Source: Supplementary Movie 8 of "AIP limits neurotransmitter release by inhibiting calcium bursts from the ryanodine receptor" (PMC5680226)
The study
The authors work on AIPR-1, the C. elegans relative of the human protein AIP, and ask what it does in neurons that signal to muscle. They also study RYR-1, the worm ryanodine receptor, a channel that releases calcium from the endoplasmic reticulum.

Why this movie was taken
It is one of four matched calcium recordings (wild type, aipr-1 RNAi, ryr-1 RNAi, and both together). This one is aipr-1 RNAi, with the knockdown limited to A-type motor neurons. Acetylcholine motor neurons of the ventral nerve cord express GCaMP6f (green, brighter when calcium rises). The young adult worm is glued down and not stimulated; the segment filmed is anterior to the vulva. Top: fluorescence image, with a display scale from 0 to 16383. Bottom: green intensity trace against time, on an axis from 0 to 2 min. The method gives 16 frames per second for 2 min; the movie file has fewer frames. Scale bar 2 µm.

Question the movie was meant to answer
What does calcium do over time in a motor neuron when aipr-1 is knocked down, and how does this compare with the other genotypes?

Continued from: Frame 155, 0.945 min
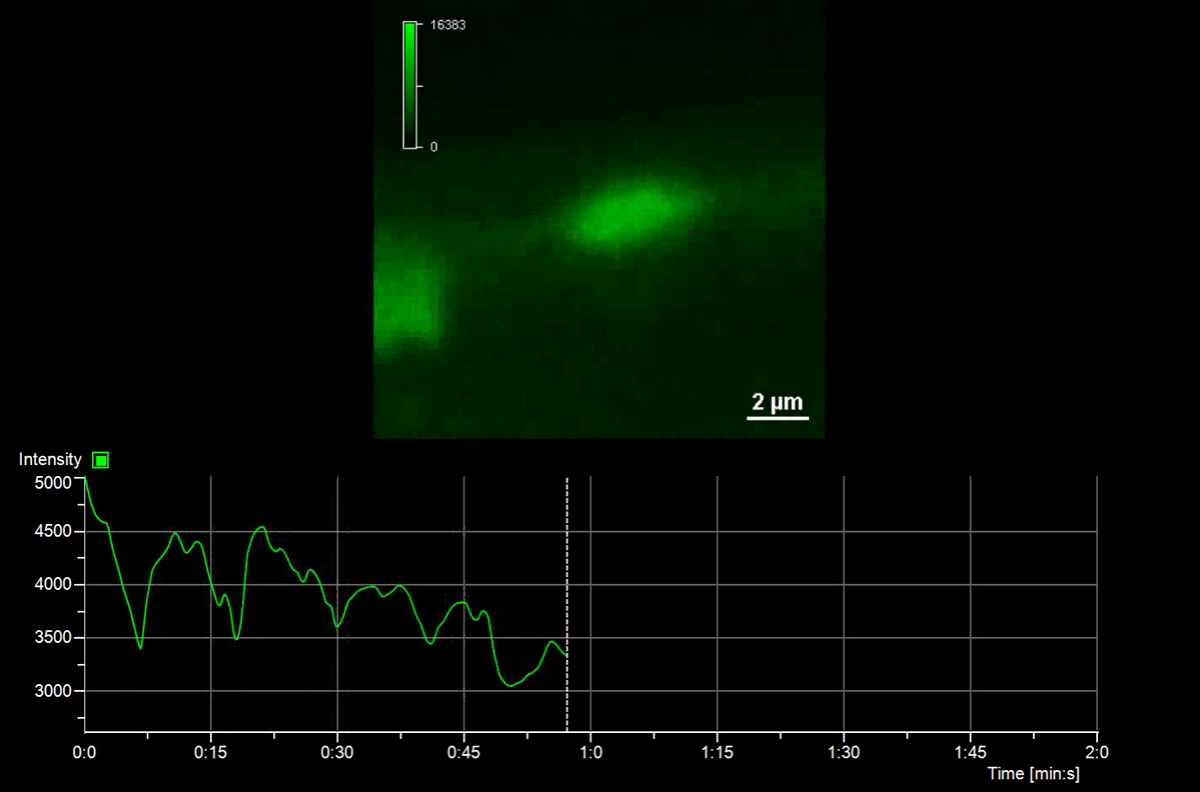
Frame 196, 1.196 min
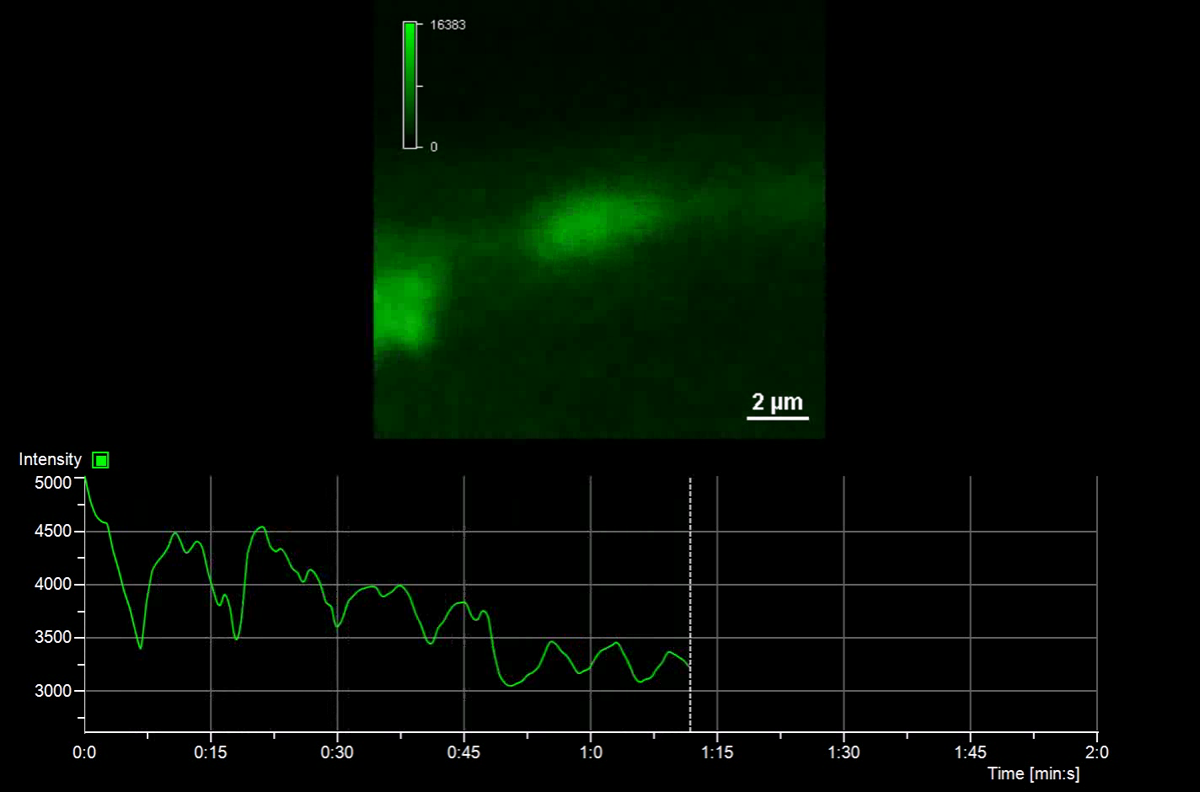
The neuron probably keeps making small calcium rises on a lower, slowly sinking level, now about every 7 s instead of 10 to 12 s. Its own GCaMP6f brightens by roughly 15 to 20% to peaks near 61 and 67 s, each about 2 s before the trace peaks of 3450 and 3360. The trace peaks later because it also gathers diffuse light around the cell, which grows as the cord slides and carries the neighbour behind into view. Brief voltage-gated entry with prompt clearance could give rises of this size. Yet each fade begins as the cord slides toward its limit, so body-wall muscle may tilt the cell out of focus, or motor-neuron activity may share the muscle's rhythm.

In the last seconds this cell dims and the neighbour brightens with little sliding, so opposite calcium changes or a tilt in focus could explain it.

The trace's troughs, near 59 and 66 s, hold at about 3090 to 3170. The cell's own low points, however, sink by about a tenth over the interval, so the trace's steady floor does not argue against bleaching. Slowly waning calcium entry is equally possible. Sustained RYR-1 overactivity after AIPR-1 loss is not evident here.

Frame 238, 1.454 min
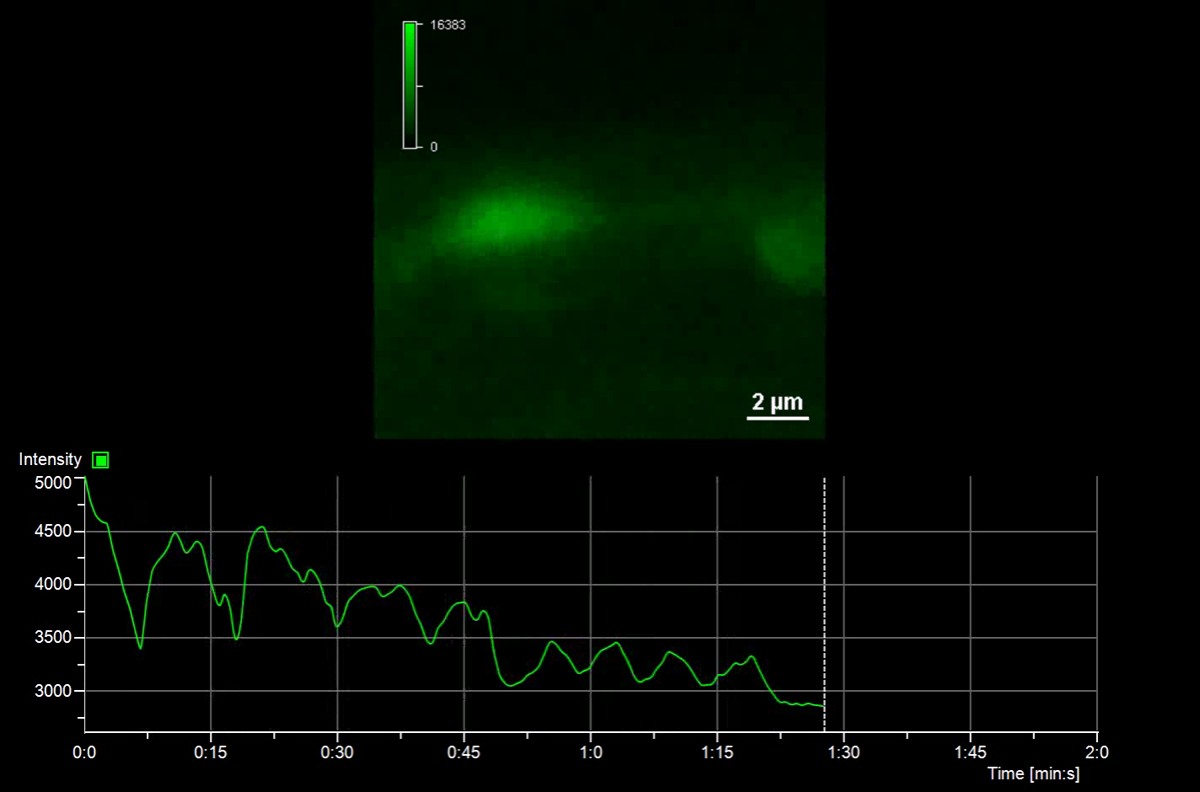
The neuron makes one more small rise near 75 s and then sinks to a low, fairly steady level, while the later trace ripple mostly reports body movement. Its core brightens by about 10% to 75 s, as brief calcium entry might give, then fades by about 15% before 79 s. Over those same seconds the trace keeps climbing, from about 3050 at 74 s to 3330 at 79 s, as the cord slides and carries the bright neighbour behind into the measured area; that cell accounts for about half of the ripple. When the cord slides back and this neighbour leaves, the trace drops to about 2880 by 83 s.

That mismatch means the trace averages a wider area than this cell. The large early swings still followed the cell's own brightness, but small ripples in the trace need not.

From 83 to 88 s the cord hardly slides, probably because body-wall muscle holds its length, and the trace stays flat near 2870. The neighbour ahead is in view throughout without lifting it. With movement reduced, no clear transient remains beyond a slight core brightening, as expected if voltage-gated entry and store release are near balance with clearance. Bleaching or a focal change could still contribute to the new minimum. RYR-1 overactivity after AIPR-1 loss is not apparent in these seconds.

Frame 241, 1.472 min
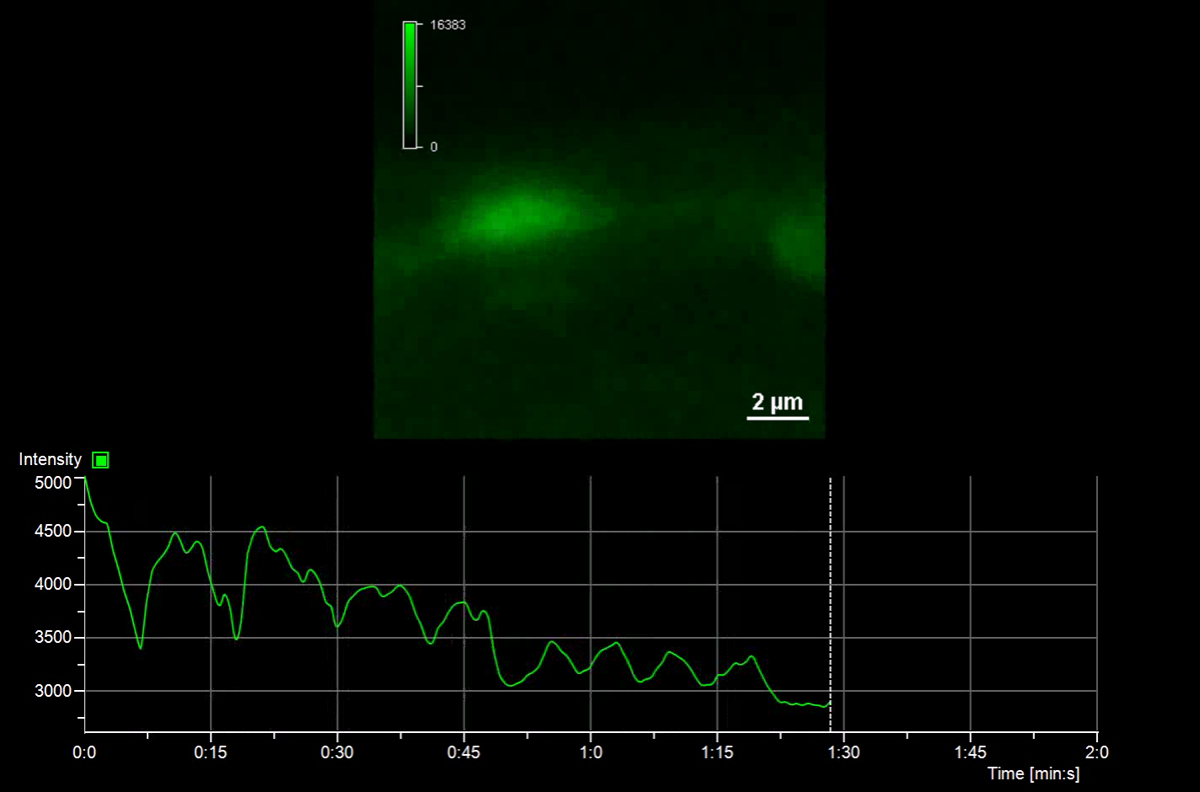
The neuron's calcium shows no resolvable change over this second, so entry and store release probably still nearly balance clearance. GCaMP6f stays similarly bright across the cell body, and the trace holds near 2860; its tiny final upturn is within flicker and does not mark a transient.

What does change is the cord's position. Within less than a second, the neuron and the neighbour ahead shift lengthwise in the same direction by about 0.3 µm, carrying that neighbour further out of view. A small body-wall muscle contraction or relaxation elsewhere in the glued worm probably moves the whole cord, which ends the quiet hold described before.

This neighbour lies on the side opposite the one that entered near 79 s. It was partly in view during the flat minimum, and the trace does not fall as it now slides out, so it adds little to the measured signal; that says nothing about the neighbour behind. One steady second says nothing new about AIPR-1 or RYR-1.

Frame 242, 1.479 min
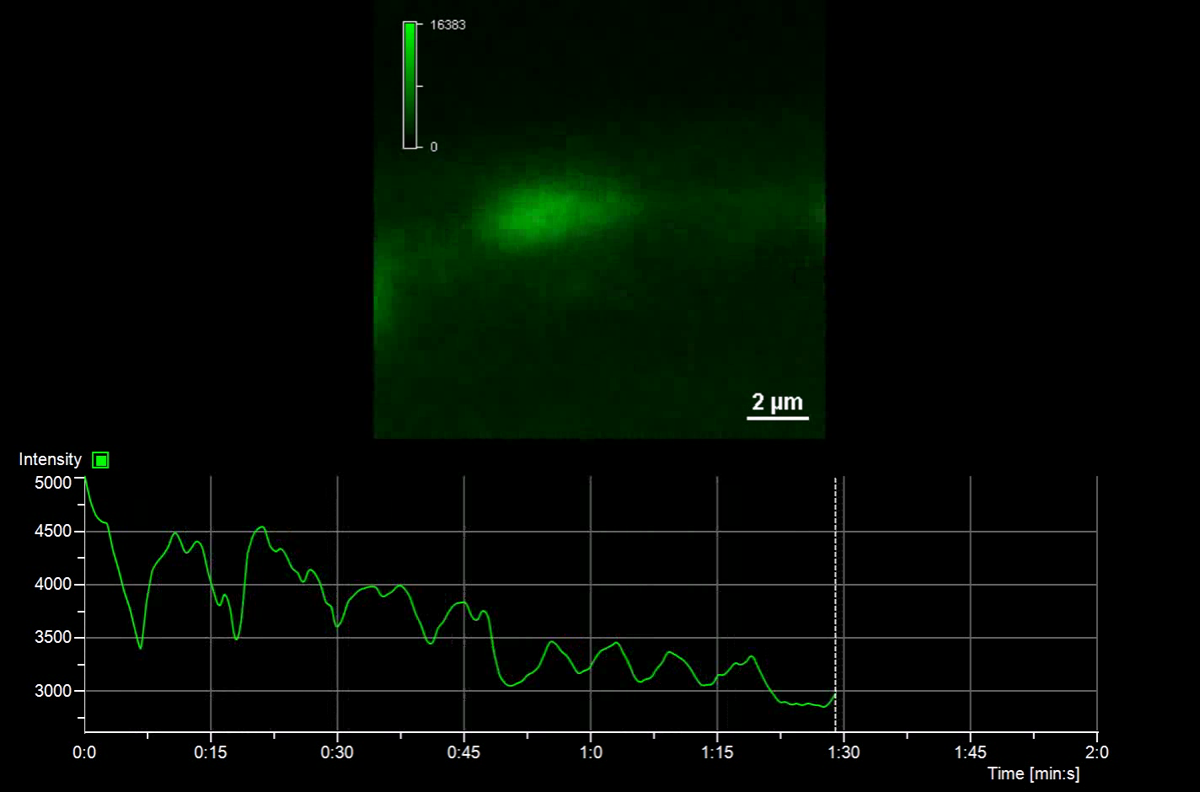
The cord makes a quick lengthwise slide, and the neuron's small apparent calcium rise is probably mostly a result of that movement. Within less than a second the cell body shifts nearly 1 µm in the same direction as in the last step. The neighbour ahead is almost out of view, and the neighbour behind, last seen near 80 s, begins to re-enter. Body-wall muscle probably shortened or relaxed outside this segment, pulling the glued worm's cord along.

The trace climbs from about 2860 to 2970, so the upturn I dismissed as flicker was the start of a rise. GCaMP6f could report a brief opening of voltage-gated channels this quickly, but the cell is hardly brighter, so the added signal lies mainly in diffuse light around it. Neither neighbour explains the rise: one is leaving and the other has barely appeared at the margin. The moving cord probably shifts out-of-focus tissue or neuronal processes into the measured area. Nothing here points to an RYR-1-driven transient.

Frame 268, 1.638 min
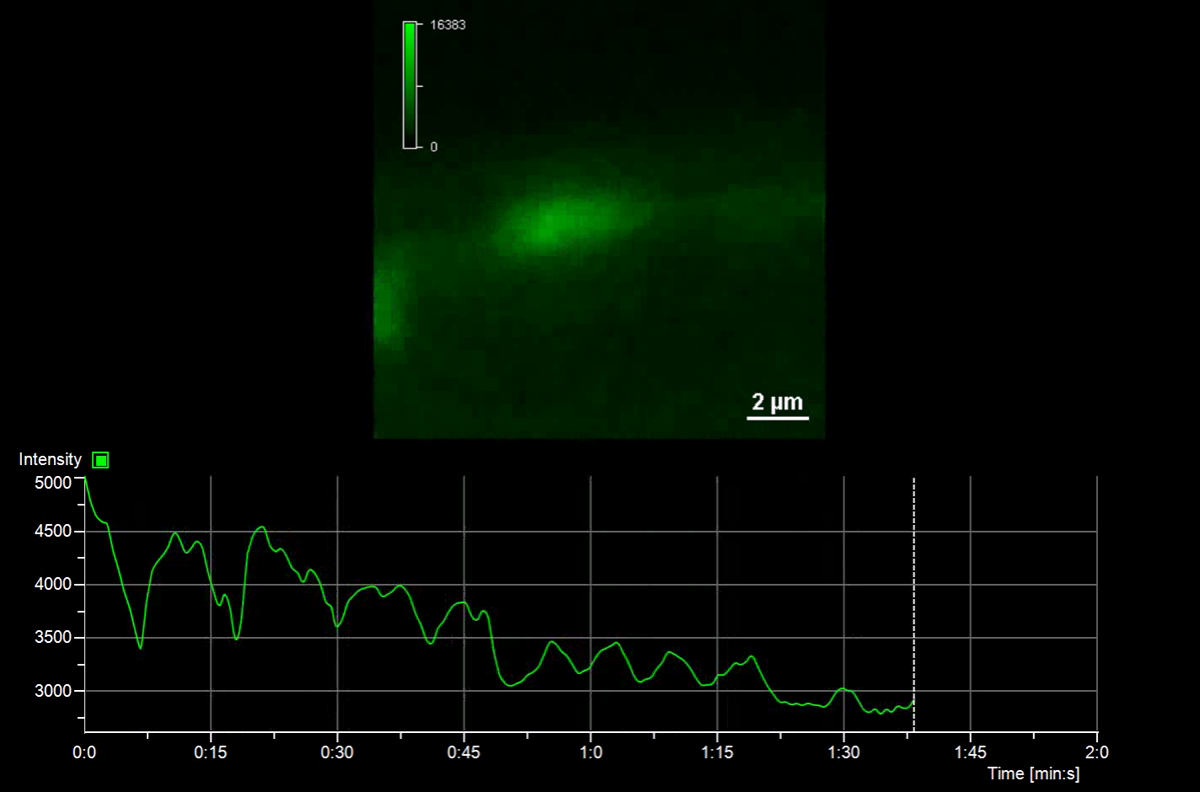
The neuron's calcium probably stays near its low resting balance, while the small bump in the trace follows the cord's movement. The trace reaches about 3020 at 90 s as the cord finishes sliding and carries the bright cell behind further into view. It falls to about 2800 by 93 s, once the cord has slid back and that cell has mostly left. The central neuron's own GCaMP6f only dips by about a tenth as the cord reverses, then stays steady for about 4 s. In the last step the same slide returns, the cell behind reappears and the trace turns up to about 2900.

This repetition favours movement over a brief opening of voltage-gated channels, although motor-neuron activity could drive the body-wall muscle that probably pulls the cord. Unlike the ripple at 79 s, this bump owes little to the cell behind, which stays at the margin; most of it is diffuse light around the neuron that rises and falls with the slide. The floor is slightly lower than before, which fits bleaching or slightly lower calcium. No sustained RYR-1-driven rise is evident in these seconds.

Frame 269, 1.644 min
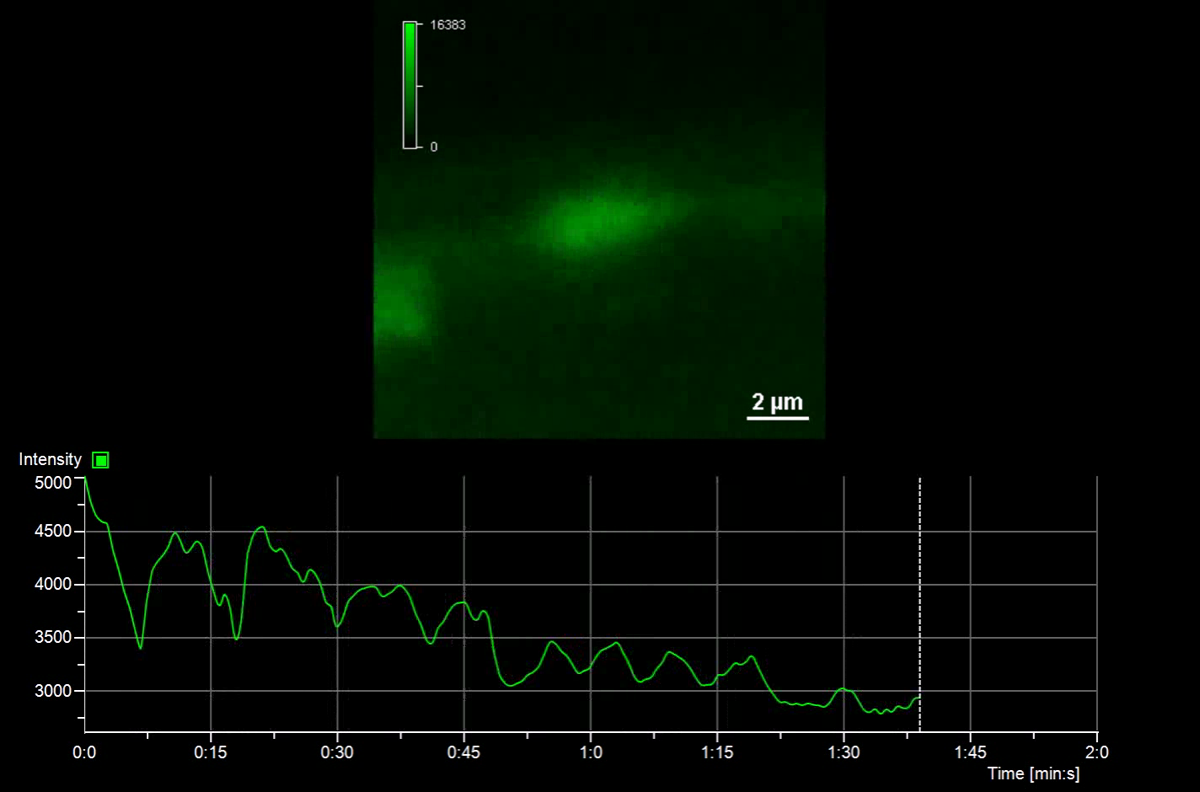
The cord slides about another 1.2 µm lengthwise in less than a second, and the neuron probably has no new calcium transient. Body-wall muscle likely shortened or relaxed outside this segment, because the central cell and the one behind it move together in the same direction, continuing the previous step. The trace rises only slightly, from about 2900 to 2940, while GCaMP6f in the central cell body looks a little dimmer, especially in its core.

Voltage-gated entry or RYR-1 release in this neuron should brighten it, so the mismatch points to light from outside the cell. The diffuse glow around it brightens with the slide, whereas the cell behind, though further in view, still lies at the margin of the measured area and adds little. The trace rose with slides in this direction near 79 and 90 s too. The dimming could reflect a slight focal tilt or blur during the movement as easily as lower calcium. AIPR-1's effect cannot be read from this step.

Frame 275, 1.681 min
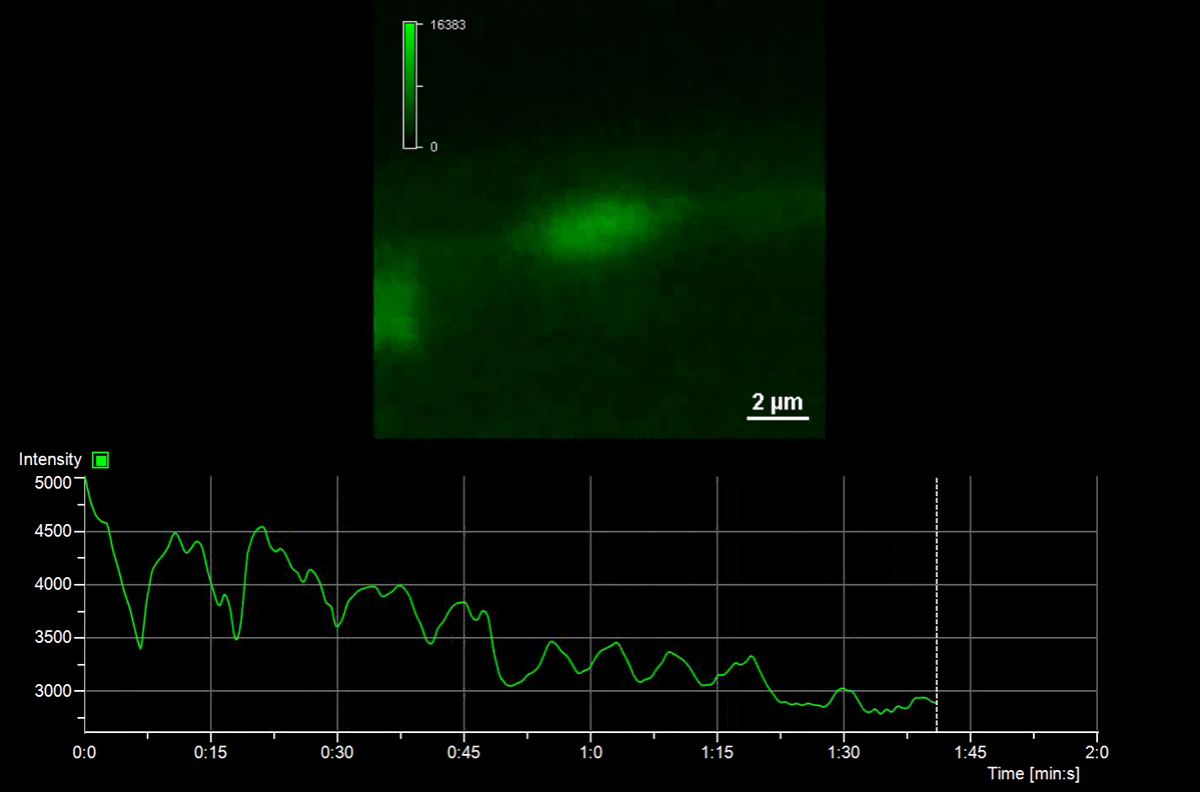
The neuron's calcium probably stays near its low balance between entry and clearance, while the cord finishes its slide and then reverses. The central cell and the one behind move together about 0.7 µm further, pause briefly, then return about 0.7 µm within roughly 1.5 s. Body-wall muscle outside this segment probably contracted and then let go, or an opposing muscle pulled the cord back against the glue.

The trace levels off near 2940 and slips to about 2890 as the cell behind withdraws, yet GCaMP6f in the core of the central cell is no dimmer and looks slightly more compact. A fall of real size in this neuron's calcium should dim its core, so the slip more likely reflects the shifting cord, with small losses from the cell's margins and the diffuse light around it. A small focal change could still mask a slight fall.

The bump lasted a few seconds and faded as the movement reversed, giving no sign of prolonged RYR-1 release. AIPR-1's effect still needs the matched recordings.

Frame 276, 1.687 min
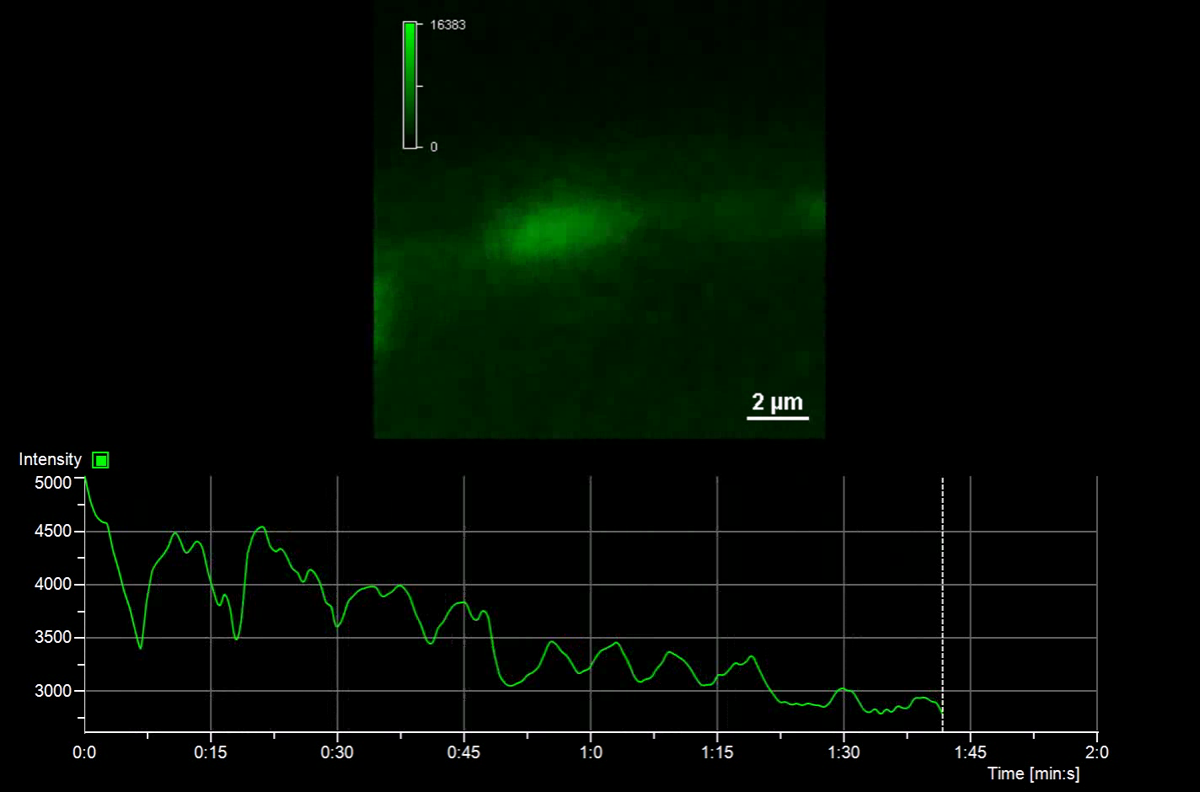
The cord springs back faster than in the preceding second, while the neuron's calcium probably stays near its low balance. In less than a second the central cell body slides roughly 1.5 µm in the same direction as the start of the reversal. The cell behind mostly leaves view, and a bright structure appears at the opposite end, probably the neighbour ahead returning. Body-wall muscle outside this segment probably let go abruptly, or the opposing muscle contracted.

The trace falls from about 2890 to 2790, but GCaMP6f in the neuron's core stays similarly bright, so pumping or reduced voltage-gated entry in this cell is a weak explanation. The core displays well above the trace value on the intensity scale, which fits a trace that averages the cell with much dimmer tissue around it. That surrounding glow accounts for most of the drop, and the departing cell behind for almost none. Nothing here indicates RYR-1 release or an effect of AIPR-1 loss.

